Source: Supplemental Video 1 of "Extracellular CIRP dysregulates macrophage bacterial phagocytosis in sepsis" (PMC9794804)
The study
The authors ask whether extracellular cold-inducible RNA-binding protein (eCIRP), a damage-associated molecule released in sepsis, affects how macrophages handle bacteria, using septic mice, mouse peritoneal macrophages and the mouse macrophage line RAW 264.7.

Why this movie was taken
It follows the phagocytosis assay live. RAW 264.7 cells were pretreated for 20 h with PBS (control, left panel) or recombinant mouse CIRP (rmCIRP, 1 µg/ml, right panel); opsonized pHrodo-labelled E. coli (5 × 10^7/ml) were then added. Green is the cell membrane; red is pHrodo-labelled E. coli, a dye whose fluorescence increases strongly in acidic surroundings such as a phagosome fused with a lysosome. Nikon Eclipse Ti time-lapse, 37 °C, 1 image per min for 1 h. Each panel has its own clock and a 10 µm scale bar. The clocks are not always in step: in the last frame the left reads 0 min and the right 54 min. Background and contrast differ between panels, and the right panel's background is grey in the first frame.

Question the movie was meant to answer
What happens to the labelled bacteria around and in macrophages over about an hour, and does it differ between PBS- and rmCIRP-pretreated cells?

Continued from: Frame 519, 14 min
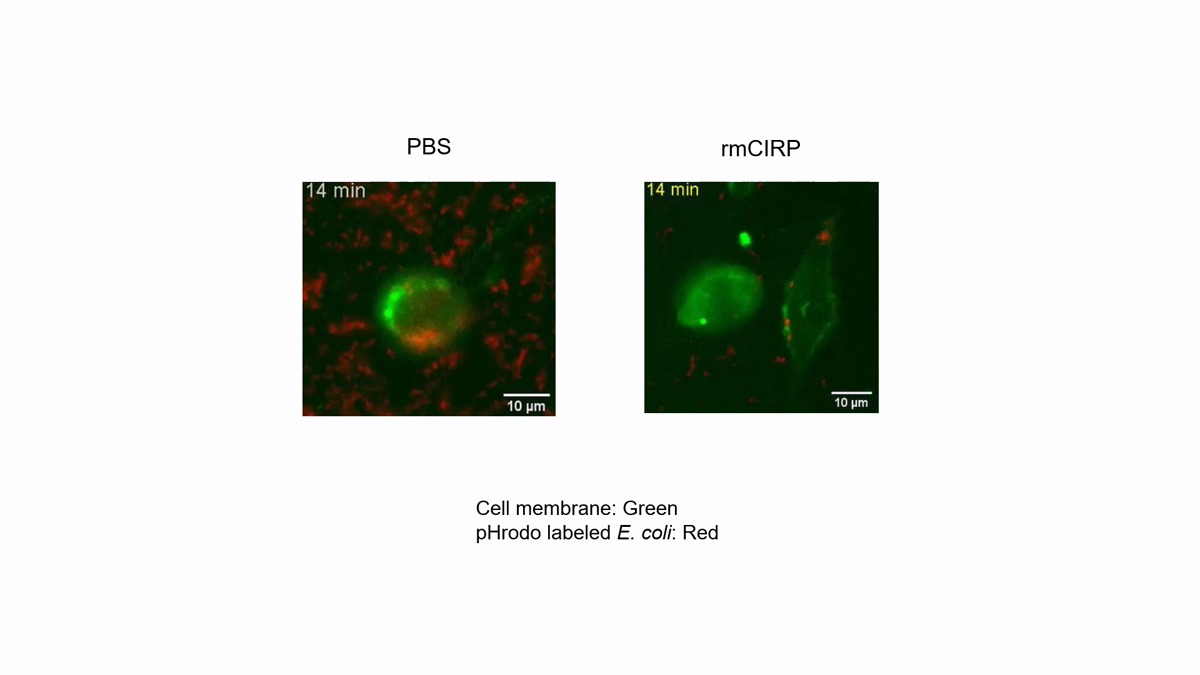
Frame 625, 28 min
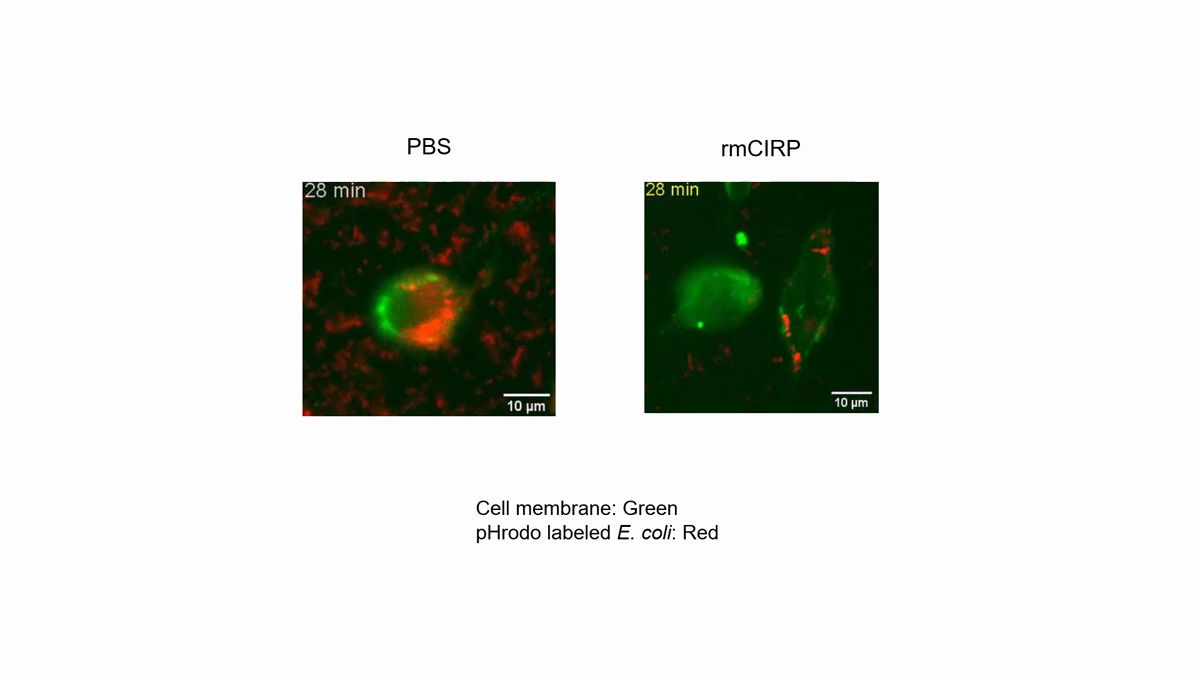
The spindle-shaped rmCIRP-treated macrophage is probably beginning to acidify some of its E. coli. The pHrodo spots along its near side brighten from 14 min, mostly by about 20 min, and merge into a thick cluster by 28 min, while free bacteria nearby stay dim. That favours sealed, acidifying phagosomes over simple binding, although more bacteria joining the clump could add signal.

The second-tip cluster is visible again by 15 to 16 min, slightly further in than before, so the earlier loss was probably a focus shift. It brightens and moves about 2 µm more toward the cell body by 28 min, past a free pair of bacteria that stays still. The cell is therefore still drawing this load inward. The first-tip cluster dims by more than half within one minute at 20 min, then shows as separate spots; a change that fast is more likely focus or loose bacteria than loss of acidity. A faint patch away from the near side is visible from about 24 min.

The tapered neighbour gathers a small patch along the edge facing the spindle cell, no brighter than free bacteria, which fits binding rather than acidification. Its narrow end extends a faint, thin process, perhaps a retraction fibre or a probing extension.

By the same clock time, the replayed PBS macrophage has built its broad crescent. The rmCIRP cells carry far less, but visible bacteria are also about fourfold sparser around them.

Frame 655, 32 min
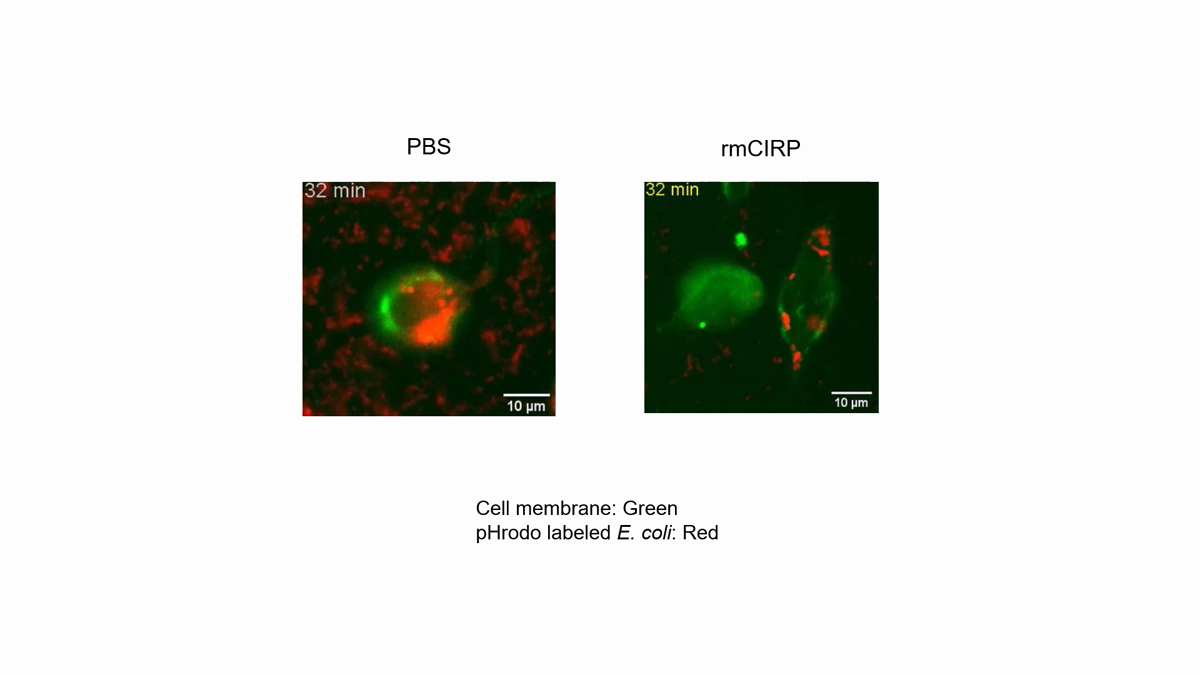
The spindle-shaped rmCIRP-treated macrophage is gaining pHrodo signal at several sites. The spots at the first tip, whose cluster faded at 20 min, become a larger cluster by 32 min. The lone spot along the side between that tip and the older side cluster, dim at 28 min, is bright again. The faint patch on the other side of the cell also becomes more distinct. It may hold acidifying phagosomes, though bacteria above or below the cell could look the same. Because the lone spot and the first-tip signal have both faded and returned, focus probably accounts for part of this rise. The side and second-tip clusters barely move in these four minutes, so the earlier inward transport from the second tip has paused. The tapered neighbour carries only its faint edge patch despite sharing the same field, so uptake differs between cells within one treatment.

In the replayed PBS macrophage, the crescent condenses into a brighter, more compact mass at one margin, while separate bodies remain along the adjoining side. This suggests that phagosomes are gathering and acidifying. The pHrodo-bearing process stays beside the cell without visibly shortening, which argues against rapid reeling-in.

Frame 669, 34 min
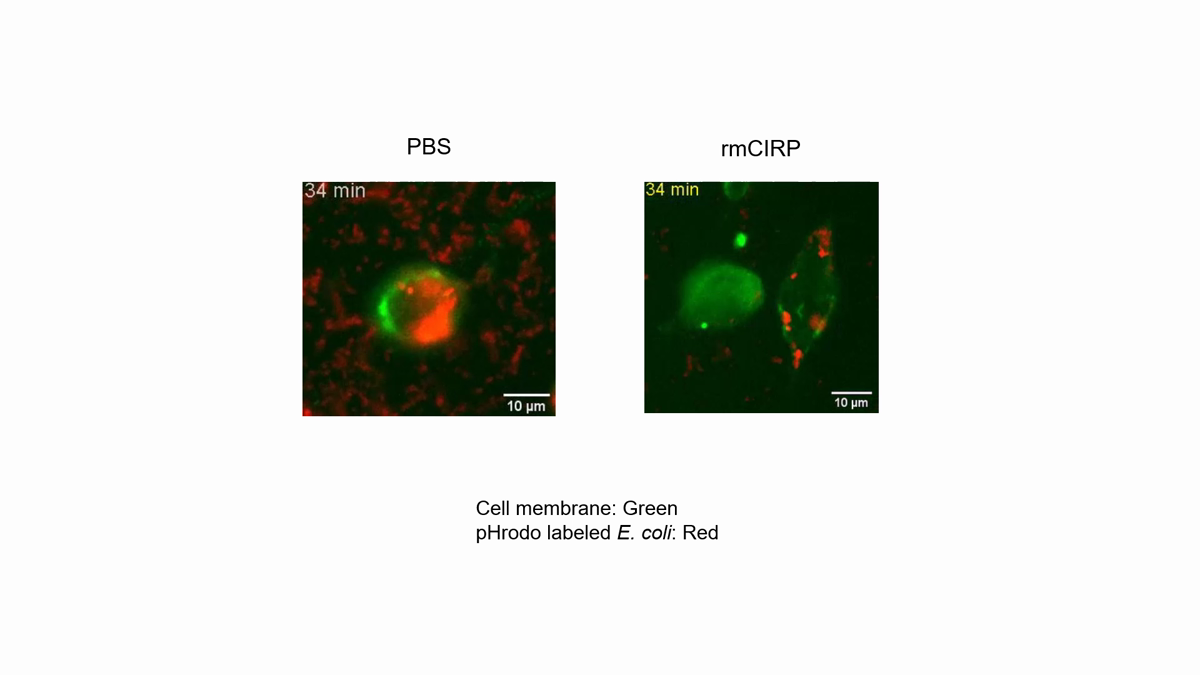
The spindle-shaped rmCIRP-treated macrophage is mostly holding its existing E. coli, with little new uptake in these two minutes. Its side and second-tip clusters stay within about 1 µm of their places, while the bodies at the first tip rearrange slightly, as loosely held bacteria or mobile phagosomes might. The patch across the cell persists and looks stronger by 34 min. Its soft outline and position near the opposite margin suggest acidified phagosomes out of the focal plane, but bacteria bound above or below the cell remain possible. A short curved membrane fold lies near the patch without enclosing it, and has been there since the first minutes, so it is not evidence of a phagocytic cup. The tapered neighbour keeps a faint edge patch; the brief membrane brightening in both cells at 33 min is a display change.

In the replayed PBS macrophage, the separate bodies merge further with the main pHrodo mass into a more continuous band, probably as phagosomes cluster and acidify. The pHrodo signal on the adjoining process fades while its membrane label remains, so the bacteria there have moved, dimmed or left focus without the process withdrawing.

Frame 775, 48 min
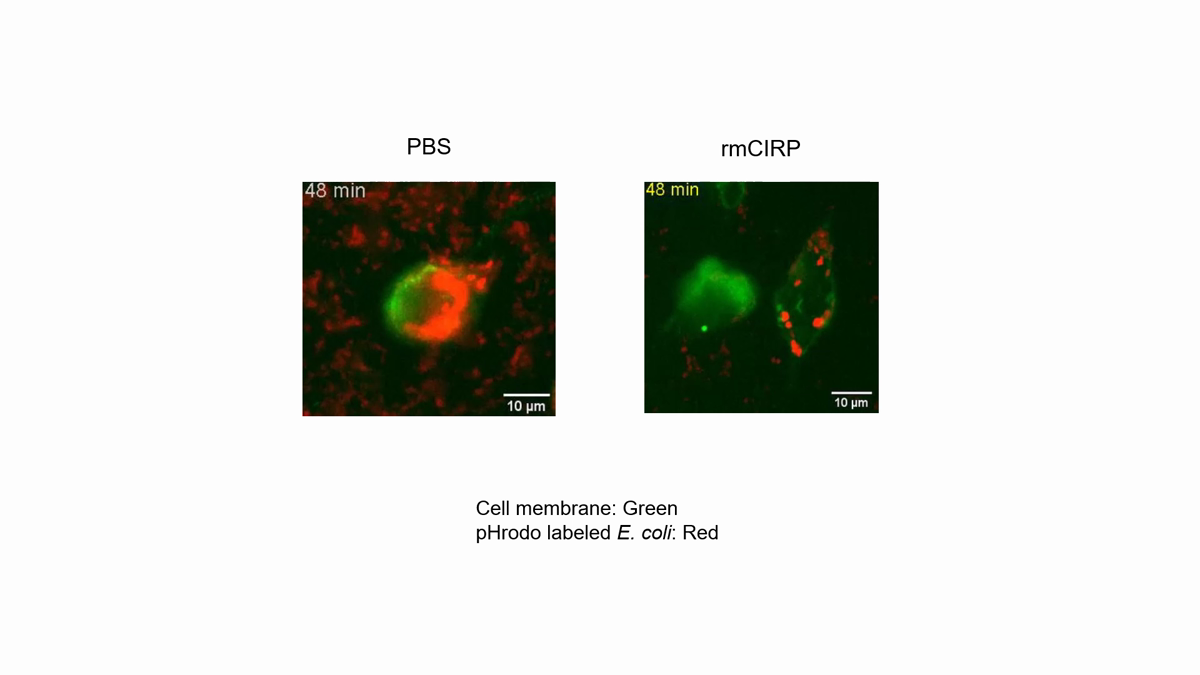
The spindle-shaped rmCIRP-treated macrophage is consolidating the E. coli it already holds more than adding to them: its total pHrodo signal rises until about 38 min and then levels off. The patch near the opposite margin becomes compact and bright by 38 min and stays so, fitting clustered, acidified phagosomes, although its sharper outline also suggests that it came into focus. The side cluster, once on top of its membrane-rich patch, now lies about 1 µm or more inside it, and it joins the second-tip cluster by 47 to 48 min; this favours internalized bacteria. The first-tip cluster breaks into separate spots after about 38 min.

The tapered neighbour probably takes in or binds the membrane-labelled body beside it, together with bacteria. The body keeps its place until 34 min, moves more than 1 µm toward the cell by 35 min and is gone at 36 min, when a knob appears on the facing margin. A short strand of bacteria lay between body and cell; at 36 min specks sit at the knob's base, and by 44 to 48 min faint signal spreads along that broad end. A second streak grows along the edge facing the spindle cell. Neither exceeds free bacteria in brightness, so acidification is not shown. The knob is much dimmer than the body, so the body may instead have floated off as a bleb formed, or been a withdrawn protrusion.

In the replayed PBS macrophage, the pHrodo mass again curves around the dim centre and joins the inner part of the outlying row by 48 min, while its membrane label becomes less concentrated at the opposite margin.

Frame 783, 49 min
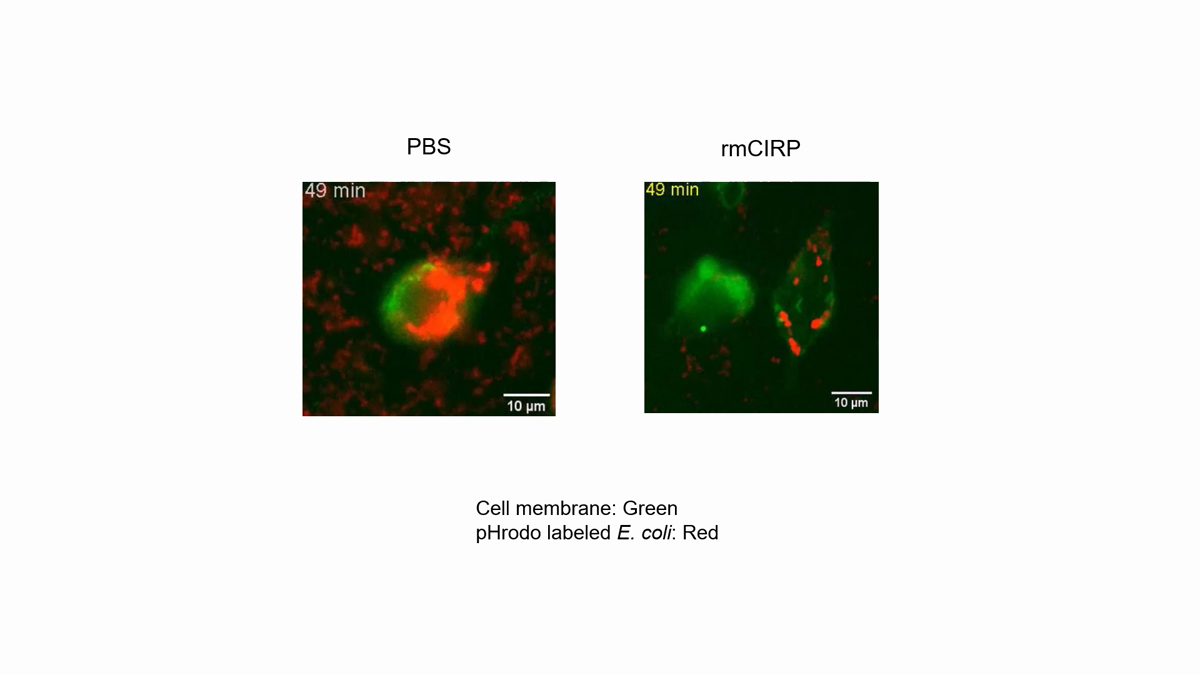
The macrophages mostly hold the loads they already had, and no new engulfment is clear in this minute. In the replayed PBS macrophage, the pHrodo band stays around the dim centre and connected to the inner part of the outlying row. Its inner edge becomes slightly more ragged, as small shifts of crowded phagosomes could produce, but the near-saturated signal hides individual compartments and any further acidification.

In the spindle-shaped rmCIRP-treated macrophage, the side and second-tip clusters and the one near the opposite margin keep their places while their outlines change slightly. Such stable positions fit phagosomes that are tethered or moving little, though bacteria held at the surface would also stay put. The first-tip spots remain scattered.

The tapered neighbour's membrane knob looks rounder and more distinct, possibly a bleb, a folded ruffle or a retained membrane body, but one frame cannot separate this from a focus change. Faint pHrodo streaks stay along its broad end, at the knob's base, and along the edge facing the spindle cell. They are far dimmer than the spindle cell's clusters, so the difference between these two rmCIRP cells persists.

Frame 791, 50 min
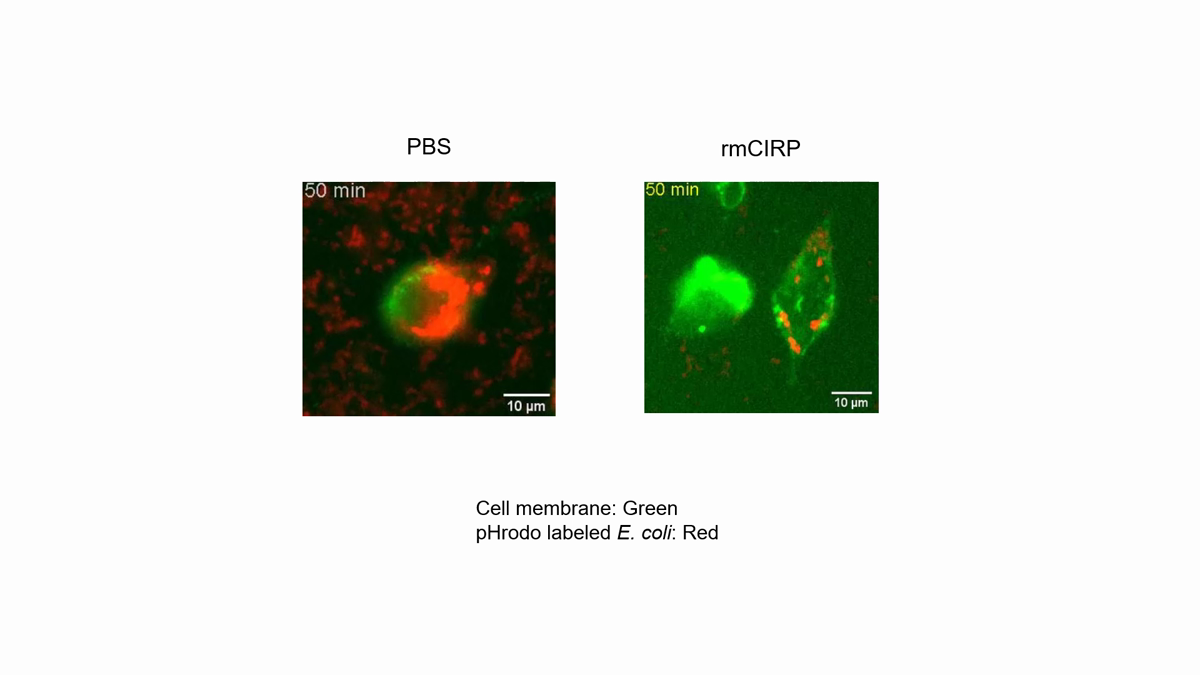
The macrophages keep their existing E. coli loads, with no clear uptake or movement of phagosomes this minute. Membrane signal jumps across the whole rmCIRP panel, background included, so this is a display change rather than membrane recruitment.

The brighter display does trace the spindle-shaped cell's outline better. Its side and second-tip pHrodo clusters lie along or just inside the margin, with membrane-rich patches on their outer side, and several first-tip spots fall within the outline. That modestly favours internalized, acidified bacteria, although bacteria above or below the cell would project the same way. The cluster near the opposite margin also lies just inside the outline rather than near the cell centre, so this load has not gathered around the nucleus as the PBS band appears to have done. A thin process still extends beyond the second-tip cluster, so that load moved in along the process rather than with a process that disappeared.

The tapered neighbour's knob is continuous with its broad end, but saturation hides whether it is a bleb or a ruffle. This cell looks more blurred than the spindle cell, perhaps because it is taller, so some dim bacteria could be missed. The PBS macrophage's pHrodo band is essentially unchanged.

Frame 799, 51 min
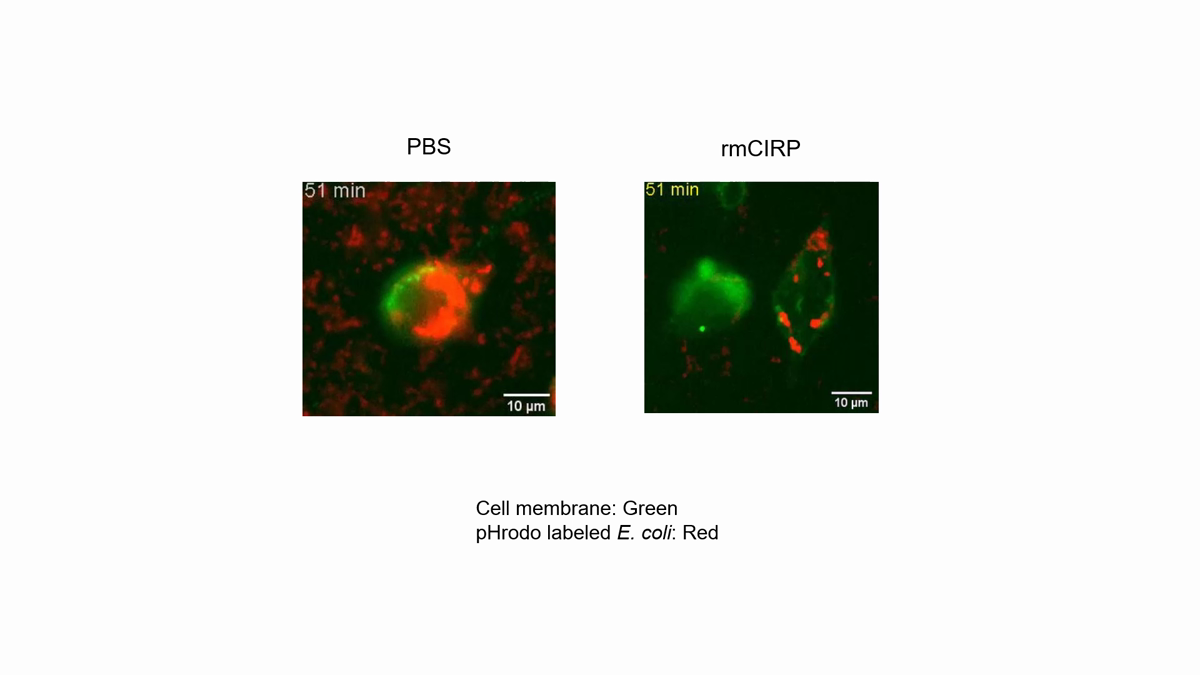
The first-tip cluster of the spindle-shaped rmCIRP-treated macrophage brightens sharply, by about half in this minute, while its other clusters change by only a few per cent. Membrane signal and background fall together across the panel, reversing the display jump at 50 min, but the first tip is also almost twice as bright as at 49 min, when the display matched. The change is therefore local. Focus is the likeliest cause, because this tip has dimmed and returned before; gathering or acidification of phagosomes there is also possible.

The tapered neighbour's lobe is again clear as a small, rounded knob on a membrane-rich broad end, more like a bleb or a retained membrane body than a broad ruffle. The faint pHrodo streaks seen before the display jump are still there, along that end and down the side facing the spindle cell. This cell has therefore probably bound a few bacteria and kept them for several minutes. The signal is thin, at the edge and no brighter than free bacteria, which fits surface attachment better than acidified phagosomes.

The PBS macrophage keeps its pHrodo band around the dim centre.

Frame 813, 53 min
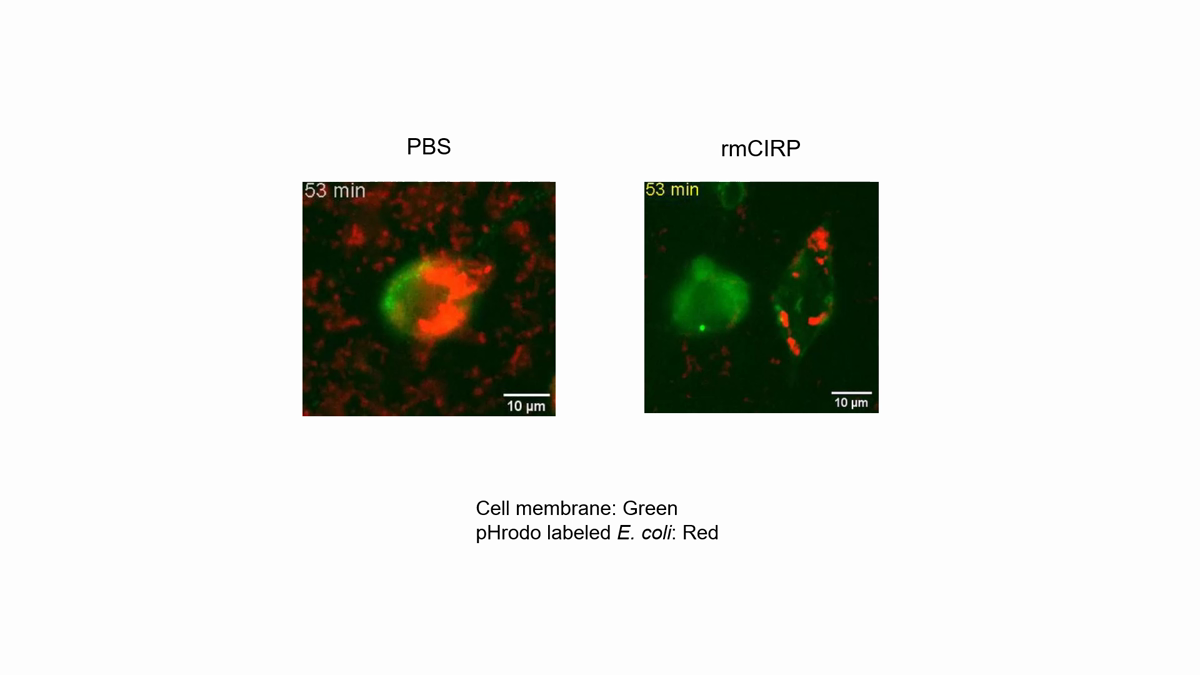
The PBS macrophage reorganizes its phagosome load abruptly: the upper part of the pHrodo band spreads into the outer bodies of the outlying row, mostly between 51 and 53 min. The inner bodies had already met the band; now the join reaches the outer ones. The row's far end barely moves while the band reaches toward it, which supports phagosomes filling a widened protrusion more than bacteria being reeled in. The band also narrows at its middle into two lobes, as clustered phagosomes sliding along microtubules might produce. However, the membrane label opposite softens at the same time, so a focus shift may contribute. New acidification cannot be judged in the saturated band.

In the spindle-shaped rmCIRP-treated macrophage, the side and second-tip clusters stay put and unchanged in signal. The first-tip cluster brightens by about another third and looks denser, perhaps from gathering or acidification, but that tip has fluctuated before. The tapered neighbour's knob fades into a softer bulge and its edge signal remains faint, so it still shows no convincing acidified uptake. A small group of bacteria has lain within a few micrometres of its narrow end for most of the hour without being taken up. A third rmCIRP cell, only partly in view, has bacteria beside it and no pHrodo signal visible inside.

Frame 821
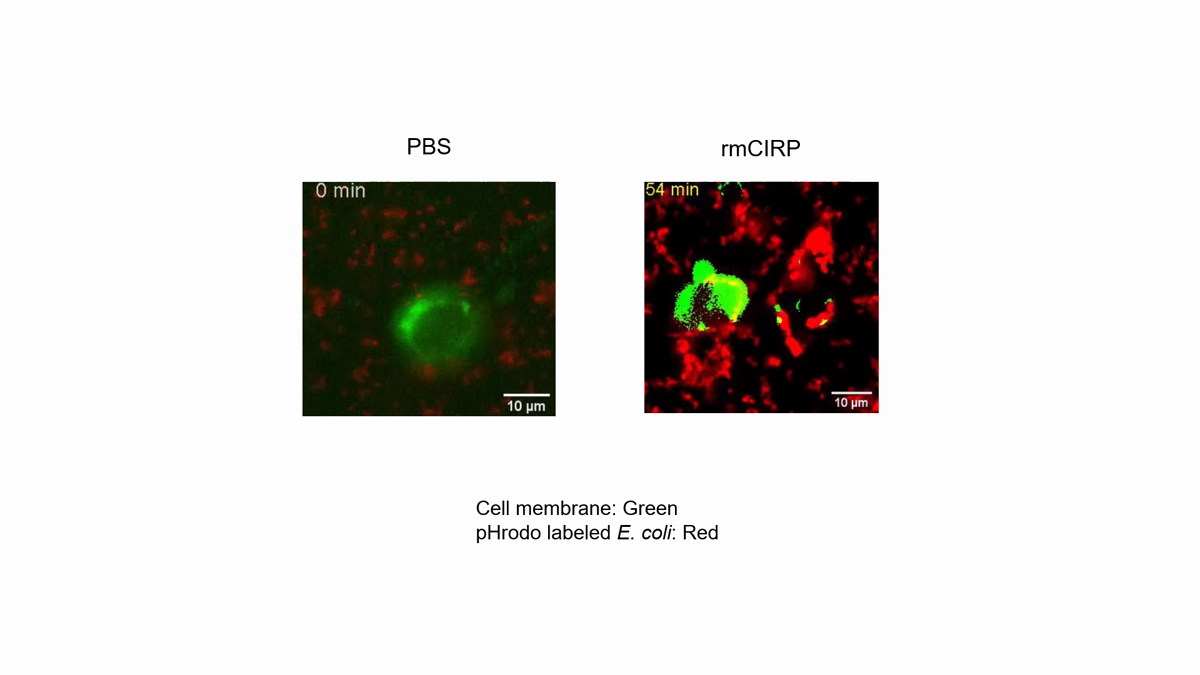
The rmCIRP-treated macrophages have more E. coli within reach than the ordinary display shows. At 54 min a much harsher display brings out clumps across the field, many where faint specks already lay at 53 min, so the bacteria did not arrive in this minute. Countable clumps rise from about 1.6 to 3.5 per 100 µm², against about 6 around the PBS cell at 53 min. The counts come from unequal displays, and merged clumps hide some bacteria. Scarce encounter is therefore a weaker explanation for low uptake than it looked, but it is not ruled out.

The tapered macrophage has a large clump against its narrow end, yet only a thin rim of pHrodo overlaps its membrane label, along the broad end and the edge facing the spindle cell. This fits poor capture or engulfment better than lack of contact, although weak acidification could also keep ingested bacteria dim. The spindle-shaped cell keeps its clusters in place; their apparent enlargement is not new uptake.

The PBS panel has restarted at 0 min, so its cell has not lost its load. The movie fits reduced phagocytosis after rmCIRP, but with so few cells and unequal displays, it cannot establish the difference or separate impaired engulfment from impaired acidification.

